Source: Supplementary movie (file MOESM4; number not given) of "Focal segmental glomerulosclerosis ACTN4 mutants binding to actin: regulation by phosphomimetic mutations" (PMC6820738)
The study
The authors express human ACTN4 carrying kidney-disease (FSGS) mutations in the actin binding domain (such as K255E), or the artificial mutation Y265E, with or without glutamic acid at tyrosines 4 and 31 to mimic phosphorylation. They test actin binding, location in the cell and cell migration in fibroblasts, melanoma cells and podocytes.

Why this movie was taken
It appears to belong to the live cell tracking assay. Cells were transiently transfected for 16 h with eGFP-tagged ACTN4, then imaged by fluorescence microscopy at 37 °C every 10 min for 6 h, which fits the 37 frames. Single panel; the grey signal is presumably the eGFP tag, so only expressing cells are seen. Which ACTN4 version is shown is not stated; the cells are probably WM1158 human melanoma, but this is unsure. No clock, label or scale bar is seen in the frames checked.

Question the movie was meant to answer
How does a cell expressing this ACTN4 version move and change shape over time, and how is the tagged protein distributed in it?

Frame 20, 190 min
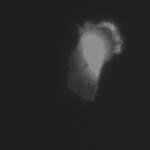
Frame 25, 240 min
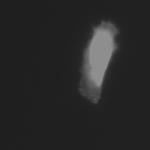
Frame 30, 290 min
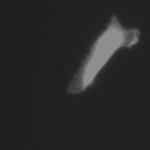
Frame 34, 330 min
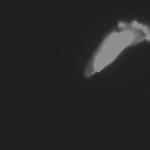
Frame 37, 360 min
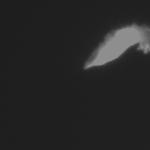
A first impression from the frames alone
The body pivots like a stiff rod about a nearly fixed middle, so the tail's outward swing may be leverage, not protrusion. Seen: between 250 and 270 min the front end of the saturated body shifts toward the new lobe while its rear end shifts the opposite way. By eye the midpoint hardly moves while the body lengthens. The rear first releases and pulls in (260 min), then moves outward (270 min). Inference: sideways traction from the new lobe could exert a torque on a stiff, compact body and swing the freed tail outward. That gives a mechanical alternative to a rear protrusion, and a way to turn in place before translating at 310-330 min. Saturation means the body outline is a threshold contour, so real rotation needs internal marks.

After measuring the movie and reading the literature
Turning cell pivots, but not like stiff rod
In one melanoma cell changing direction, the bright body turned about 22 degrees around a point near its middle in 40 minutes, but it also stretched, and in the one 10-minute step where the tail moved outward it went farther than a stiff rod would have carried it.

Torque, adhesion and actin assembly leave no signal in this movie, and the bright body is saturated, so the proposed cause cannot be tested. What can be tested is geometry, in one turn of one cell: a WM1158 melanoma cell with Y4/31E ACTN4-eGFP, matched by eye to the labelled still in Fig S2A.

The pivot is there. From 240 to 280 min the body contour turns about 22 degrees. Its front moves 12 px right and its rear 8.5 px left, while the centroid moves about 4 px. Rotation raises the overlap of the outlines from about 0.54 to 0.85 at three of three thresholds, with a pivot about 9 px behind the centroid. The middle is not fixed at every step: at 250-260 min the body also shifts 3.5 px up. The rear pulls in at that step and moves outward at the next.

The stiff rod fails. By 300 min the body is 22% longer and 14% narrower at nearly constant area. I then used the body's rigid motion to predict the tail. In 9 of 11 steps the tip falls within 1.7 px of the prediction. At 260-270 min, the swing in question, it lies 6.7 px beyond. That excess holds at nine of nine threshold pairs and is unaffected by shifting the frame, so stage movement does not explain it. One other step misses the opposite way, by 3.6 px, as the tail retracts.

This does not prove protrusion. Over 240-280 min, rotation plus uniform stretch predicts the tip to 1 px, although for the single step it leaves 5.6 px and by 300 min it overshoots by 6 px. The dim tail at 270 min is no larger or brighter than before release. Stretch, rebound and re-spreading therefore remain open. The side lobe is not the only trigger, since the body rotated 4-6 degrees per step at several steps before it. Stage drift could not be measured: the test failed its control at two of three frame pairs.

Of four other movies, one clearly and one weakly show axis rotation; none shows the released tail by eye.

The paper's figures for this assay plot speed and protein distribution, not turning (text). The nearest opened paper links turning keratocytes to asymmetric traction. This is most likely an ordinary turn of a deformable cell. The useful point is narrow: rigid leverage fits most steps but not the one it was proposed for.

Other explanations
1. Stiff-rod leverage as the whole cause (first reader): about 0.08. For: rigid rotation explains most of the body overlap, and about 92 of 179 newly covered rear pixels at 25 to 29; whole-rear overlap 0.44 to 0.73. Against: 22% lengthening; 62 of 157 gained rear pixels and a 6.7 px tip miss at 27 to 28. Passive swing as a part of the sideways motion: about 0.5.
2. Rear protrusion as the whole cause: about 0.07. For: the 27 to 28 excess. Against: body and tail rotate together at the other steps; stretch suffices over 25 to 29.
3. Redistribution of protein or thickness within a clipped contour, without true rotation: about 0.1. For: no internal marks. Against: three thresholds agree, and the low-threshold outline also realigns, 14.8 to 40.2 deg, though that includes the lobe.
4. Stage or focus shift: about 0.05. Drift is unmeasurable, so the pull-in and rebound relative to the dish may include it. It cannot rotate the body or make the 6.7 px excess.

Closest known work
Nearest opened: PMC6396918 (passages). Keratocyte turns with traction maps; traction loses left-right symmetry and migration direction reorients before the traction dipoles. Same: turning tied to asymmetric traction. Differs: forces measured, keratocyte pairs, no released and regained tail. Left as new: only the contour geometry of one turn in one melanoma cell.
PMC3914813 (opened, passages): a stabilised lamellipodium can take over the lead and set direction. Differs: theory, no body rotation.
PMC6050267, PMC12582641 (abstracts only): keratocyte cell body and stress fibres roll like a wheel; a different axis.
PMC8942371 (abstract only): protrusion and retraction cycles with Rac1, RhoA and traction; no turn geometry.
That crawling cells turn by a side lobe, rear release and realignment is established knowledge. Ten searches found no open paper with this exact measurement; that is a weak negative.

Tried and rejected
- My earlier idea that stage jitter could explain part of the 6.7 px excess: wrong. The prediction is made after registering the body, and added shifts left it unchanged.
- Background drift measurement: failed its own control at 2 of 3 frame pairs, so the zero shifts of a check are not used.
- Net new rear protrusion: not supported; dim tail no larger at frame 28 than 26, and stretch predicts the tip over 25 to 29.
- Internal marks: none in the clipped body.
- Side lobe as sole trigger: rotation starts before it.

